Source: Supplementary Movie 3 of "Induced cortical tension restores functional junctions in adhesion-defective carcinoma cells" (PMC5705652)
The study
The authors work with human colon carcinoma cell lines whose cells associate only loosely and lack normal apical cell-cell junctions. They treat the cells with drugs that depolymerize microtubules, such as nocodazole, and examine the cytoskeleton, its regulators and the cell-cell contacts by immunostaining, knockdown and live imaging.

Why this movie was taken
It follows non-muscle myosin II in living cells during drug treatment. HT29 cells were transfected with MLC2-EGFP, a fluorescent myosin regulatory light chain; brighter signal means more of the tagged protein at that place. Single panel, greyscale, one colony of cells, focused on their apical portions (spinning-disc confocal). Nocodazole (10 µM) is added after imaging has started; the supplement says the addition is indicated within the video, but the exact frame is not given in the text. One frame every 2 min for 64 min (33 frames). No scale bar is visible in the first and last frames.

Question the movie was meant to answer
Does the distribution of myosin light chain at the apical side of the cells change after nocodazole is added and, if so, how, when, and is it the same in all cells of the colony?

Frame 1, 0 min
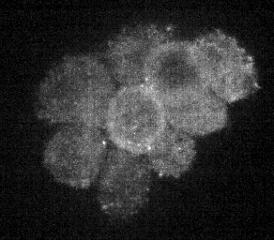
These HT29 colon carcinoma cells carry non-muscle myosin II, the motor that assembles into bipolar filaments and pulls on actin. MLC2-EGFP marks its regulatory light chain; phosphorylation of this subunit, for instance by Rho-kinase, promotes filament assembly and contraction. In well-ordered epithelia, actomyosin lines the apical junctions as a continuous belt that tenses neighbouring cells against one another, but this line associates only loosely and lacks normal apical junctions. Microtubules can restrain contractility; in other cells they sequester the Rho activator GEF-H1, and depolymerizing them releases it. Nocodazole will test whether removing microtubules redistributes apical myosin here.

At the start, myosin is mostly dispersed through the cytoplasm and cortex of the roughly eight or nine cells, and no sharp line of it follows their shared borders. The central rounded cell has a broad, soft peripheral band, more like diffuse cortical enrichment than a junctional belt. A few bright puncta sit near its edges and at contacts, probably small local myosin clusters. Lobed outer margins fit weak cohesion. Cells differ in brightness, at least partly through unequal transfection or height in the focal plane, so each is best compared with itself. Nothing in this frame indicates that drug is present yet.

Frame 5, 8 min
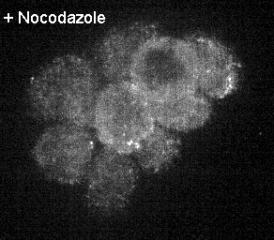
Nocodazole is marked as added at 8 min, so the preceding frames give a baseline. Until then, apical myosin stays mostly dispersed, with small clusters appearing and fading at the central cell's lower contacts and the outermost cell's free edge. These loosely joined cells therefore already assemble transient, local myosin foci without microtubule loss.

In the first marked frame, the outermost cell has gathered myosin into a bright, uneven arc along its free margin, where only isolated spots lay before. Clusters at the central cell's lower border are also more prominent. Most other cells remain diffuse, and no continuous junctional belt has formed. Early RhoA/Rho-kinase activation could concentrate myosin this way, but that is a guess: the change spans a single frame, and the colony shifts as drug is added, so a change in focal plane could contribute, including to the central cell's less distinct peripheral band. Persistence of the arc would favour a true response.

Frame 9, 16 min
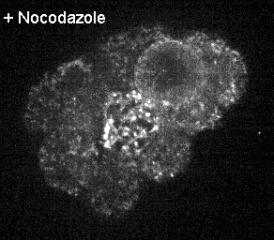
Within 2 min of the drug label appearing, the central cell turns its dispersed myosin into dense cortical assemblies, while most neighbours lag behind. Its clusters line the periphery at 10 min and fuse into a nearly continuous, partly double ring at 12 min, with a finer mesh inside. By 14 min the ring is breaking up as the mesh coarsens, and by 16 min it has given way to scattered foci and one dense strip along a side. Meanwhile the myosin-covered face of the cell shrinks, losing roughly a quarter of its area between 12 and 16 min, as expected if contractile actomyosin pulls itself into clumps, although a shift of the focal plane toward the cell's top could also replace ring with mesh.

The other cells gain puncta by 14–16 min, mainly near their margins, while their signal fades by about a fifth to a quarter, faster than before the drug, which suggests myosin is moving from a soluble pool into filaments. GEF-H1–Rho activation remains a plausible but untested trigger. The outermost cell's early arc did not persist intact; it broke into spots. The clefts between the outer cells begin to fill, so the lobed colony is starting to smooth its outline, but lasting junctional belts have not formed.

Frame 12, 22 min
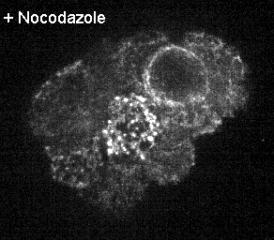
The response is spreading, but each cell organizes myosin differently. The large rounded cell bordering the clustered one concentrates its myosin into a sharp cortical rim: its outline gains contrast gradually from 16 min, is crisp by 20 min and is a nearly complete ring at 22 min, around a dim interior. The ring's radius has already fallen by about a tenth since 16 min. This fits a tensing, contracting cortex, though a focal shift could also sharpen the rim.

The central cell keeps reorganizing. Its dense side strip breaks up, and by 20 min beads line its periphery, leaving a sparser middle that partly refills by 22 min. A thin myosin-lined loop encloses a dim pocket at its border at 18 min, and a smaller pocket flanked by bright clumps is still there at 20 and 22 min. It could be a bleb drawing back, but other cells' blebs usually retract in 1–2 min (PMC4632591), so a vacuole or a gap between cells is also possible.

Myosin also gathers into narrow bands along the free margin of the large outer cell across the central cell from the notch, and along the notch edge of the small cell wedged between the central and ringed cells. The outer cells close up their clefts, so by 20 min the lobed colony has a smoother, more compact outline. The bands still lie mostly on free edges, without a shared junctional belt.

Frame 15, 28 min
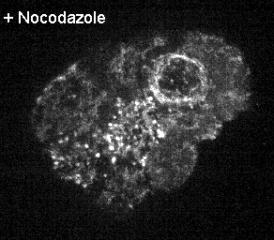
The ringed cell is now building a thicker, tighter myosin ring, the closest thing yet to a circumferential belt. Its opening loses about 40% of its area from 22 to 28 min. A second strand is visible beside the rim on the central cell's side at 24 min, and by 28 min the ring is a broad band. Its outer edge moves less than its inner edge, so myosin accumulates inward while the ring probably contracts, like a purse-string. Puncta appear inside from 26 min, which could be new apical assemblies, or a doming cap entering focus. This ring faces neighbours, unlike the free-edge bands, but without a junction marker its attachment to contacts is unproven.

The central cell follows another course: its clusters keep rearranging as a mesh and its beaded outline breaks up by 28 min. Its neighbour at the colony's outer edge, on the side away from the notch, already carries several foci at 22–24 min, and their number roughly doubles between 26 and 28 min, so its delayed response builds up gradually before this jump. The cell beside the notch stays largely diffuse, so cells still differ.

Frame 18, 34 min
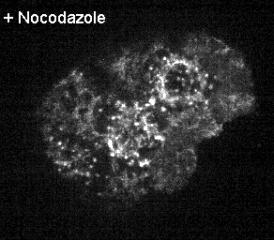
The ringed cell's myosin ring finishes most of its closure and loses its continuity, so the smooth belt of 28 min was a transient state. The ring turns lumpy by 30 min, thickest on the side facing the central cell. Its opening shrinks by about another third by 32 min and then holds at 34 min, with gaps and weak stretches on the side away from the central cell. Bright puncta now lie outside it, roughly where the outer rim had been. Contraction may be tearing the network, leaving clumps behind as the inner strand pulls in; a section nearer a domed cell top would also give a smaller ring.

The central cell condenses myosin into a small, bright loop on its side toward the colony-edge neighbour by 32 min, which loosens by 34 min, while a strand persists on its opposite side. The colony-edge neighbour keeps its foci, supporting a genuine delayed response. The large outer cell beside it now joins in: the band on its free margin fades, and its interior becomes a myosin mesh around rounded dim pockets, with a curved strand facing the central cell by 34 min. The cell beside the notch stays mostly diffuse, with only a thin arc at its corner nearest the notch.

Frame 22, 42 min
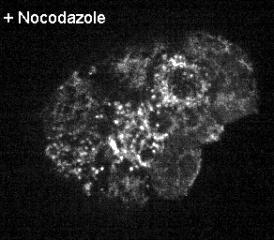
The ringed cell's myosin network stops closing and holds its opening nearly constant from 34 to 42 min, after the fast constriction before. At 38 min a thin inner strand edges the opening within a broad field of puncta, and by 42 min the ring is largely a collar of clumps. Contractile force may now be balanced by anchorage or by resistance from the cell's contents, or tension may have exceeded the network's cohesion; filaments are probably turning over, and a shift in focal height on a domed cell could alter the strands seen.

The central cell keeps remodelling its mesh, but one thick myosin bar on its side toward the colony-edge neighbour lasts throughout, unlike its earlier short-lived clusters. It could be a tensed cortical bundle or contact. By 42 min, myosin also partly outlines rounded dim pockets on its side toward the notch. One has been recognizable there since 34 min, rather long for a single bleb, so vacuoles or gaps between cells are as plausible.

The colony-edge neighbour keeps its foci, and the large outer cell beside it carries a punctate mesh too. The cell beside the notch remains diffuse inside but builds a rim on its free edge, visible by 38 min and about twice as bright as the adjoining cytoplasm by 42 min.

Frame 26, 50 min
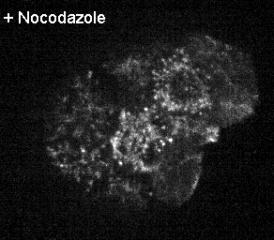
The colony has moved from building myosin structures to remodelling them. The ringed cell keeps its open collar, with an opening of steady size: at 44 min, short strands radiate from its inner edge toward outlying clumps on the side nearest the central cell, as if contractile cables linked the two. They merge into clumps by 46 min. A thin inner strand persists on the opposite side through 48 min. At 50 min all cells dim and blur together within a single frame, which points to a focal shift rather than simultaneous filament disassembly or gradual bleaching.

The central cell gathers coarse clumps at 44–46 min, then carries a finer mesh by 50 min. Its thick bar lasts through 48 min and softens into the cell's edge. The arc beneath the dim pocket facing the small wedged cell breaks into beads, while myosin along the border near the cell beside the notch draws into a nearly continuous arc from 46 min, so one cortical stretch fragments as another consolidates.

Myosin at the notch compacts into a bright clump at 44 min and stays there. The cell beside the notch keeps its free-edge rim and gains a thin, straight myosin line reaching inward from that edge by 46 min, perhaps a contact with an overlapping neighbour. A shared belt has still not formed.

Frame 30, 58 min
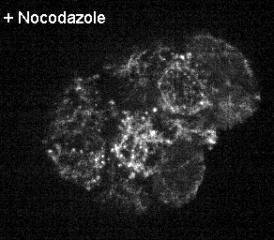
The ringed cell is reassembling a finer circumferential myosin network. Its collar of clumps resolves into a thin ring around a punctate interior at 54 min, is patchy again at 56 min, and by 58 min is nearly continuous, though much fainter than the broad ring of 28 min. The ring sits slightly wider than at 48 min, so this looks like filament turnover and remodelling rather than a second purse-string, though a focal shift could help sharpen it.

The central cell's myosin domain becomes more compact between 52 and 58 min. Its thick side bar is bright again from 52 to 56 min, so its softening at 50 min was not a lasting loss, and the colony's partial recovery of signal supports a brief focal change behind that dimming. By 58 min the bar opens into coarse strands around dim pockets. The small wedged cell lays down a more continuous myosin band from the pocket beside the central cell to the notch, perhaps along a contact.

The colony-edge neighbour gathers foci near its margins. The large, now diffuse cell beyond the ringed cell, where the brief arc appeared at 8 min, gains a thin free-edge rim by 58 min. Responses remain uneven, without a colony-wide belt.

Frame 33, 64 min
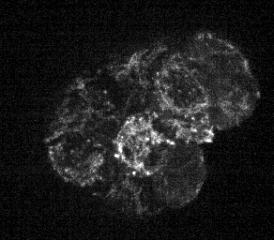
The central cell keeps its myosin in the compact domain it had reached by 58 min, but knits it together. Separate clumps at 58–60 min give way to a dense mesh, bounded by 64 min by a nearly continuous cortical edge toward the colony-edge neighbour, which suggests a tensed cortex still being rebuilt. The band through the small wedged cell lasts and thickens into coarse strands from the dim pocket to the notch, and this cell's myosin brightens while the colony as a whole fades. A separate short bar reaches from the central cell toward it, but a gap remains between them at 64 min, so one continuous structure across both cells is unproven.

The colony-edge neighbour now lines its free margin with a curved myosin rim, clearest at 62–64 min, while a line marks its border with the adjoining large outer cell, possibly a contact. The outermost cell beyond the ringed cell strengthens its free-edge rim. The ringed cell keeps a patchy, open ring without closing it further.

Over the hour, myosin therefore shifted from largely dispersed to cortical rings, meshes and bands, within minutes in the central cell and later or weakly elsewhere, while the colony smoothed its lobed outline early on. RhoA activation remains a likely but untested cause, and no colony-wide belt formed.

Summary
Non-muscle myosin II becomes contractile when it assembles into filaments on actin. Microtubules can restrain this by holding the Rho activator GEF-H1; in breast cancer cells nocodazole releases it and activates RhoA (PMC7399486). Before nocodazole, these loosely attached HT29 cells keep MLC2-EGFP mostly dispersed, with a soft cortical band in the central cell and a few transient foci (0–6 min). After the drug label appears at 8 min, the central cell assembles clusters at 10 min, a near-continuous ring at 12 min and a coarse mesh by 16 min, as its myosin-covered face shrinks. The outer cells gain small puncta by 14–16 min and close up the clefts between them, so the colony outline is smoother by 20 min. A rounded neighbour forms a sharp rim by 22 min, which thickens and narrows until about 32 min, losing more than half of its opening, then holds that size as a clumpy collar and is rebuilt as a finer, slightly wider ring by 58 min. The colony-edge neighbour carries foci from 22–24 min, doubled by 28 min, and a curved rim by 62–64 min. The cell beside the notch stays diffuse except for a free-edge rim, distinct by 42 min. Myosin thus moves from dispersed to cortical, followed by continual remodelling, probably driven by Rho/Rho-kinase.

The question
Yes: apical myosin shifts from diffuse signal to puncta, meshes, rings and marginal bands. The response starts within about 2 min in the central cell (8–16 min), brings small puncta to other cells by 14–16 min, sharpens the ringed cell's rim by 20–22 min, builds foci in the colony-edge neighbour from 22–28 min and a mesh in the large outer cell by 30–34 min, and stays confined to a free-edge rim in the cell beside the notch. It is therefore not uniform. Compare 0, 12, 22, 34 and 64 min. The movie answers timing and unevenness clearly, but junctional recruitment only partly: several cells have cortical outlines by 64 min, yet no colony-wide belt forms and no junction marker is present. Focal drift, the lack of a vehicle control for myosin, and a single colony limit the causal claim. A companion transmitted-light movie helps with shape only: its untreated cells stay lobed over the first hour, while its treated colony flattens and smooths soon after the drug label appears. The drug label is absent at 64 min, without explanation.

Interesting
First, the ringed cell's myosin ring closes quickly, stalls at about 32 min, turns clumpy and later re-forms more finely (22–58 min). Contraction may be balanced by anchorage or by the cell's contents, or tension may outrun actin crosslinking. I am fairly sure of the narrowing and the stall, less of the cause, because a domed cell could mimic closure. Z-stacks with an actin marker, plus laser ablation of the ring, would test this.

Second, neighbours under the same drug respond at different times and strengths. This could reflect differences in Rho activators, cell-cycle stage or microtubule loss, or merely expression and height. I am fairly sure of the difference, unsure of its origin. Imaging microtubules, a RhoA sensor and MLC2 together, with a cell-cycle reporter, would separate these.

Third, myosin-lined dim pockets form at the central cell's border, one at 18 min that is smaller but still present at 22 min, and another recognizable from 34 min onward. Microtubule-depolymerizing drugs cause blebbing through GEF-H1/Rho-kinase/MLC2 in endothelial cells (PMC7339229), but blebs usually retract in 1–2 min (PMC4632591), so such long-lived pockets may instead be vacuoles or gaps between cells; confidence is low. A membrane marker, faster imaging and Rho-kinase inhibition would distinguish them.

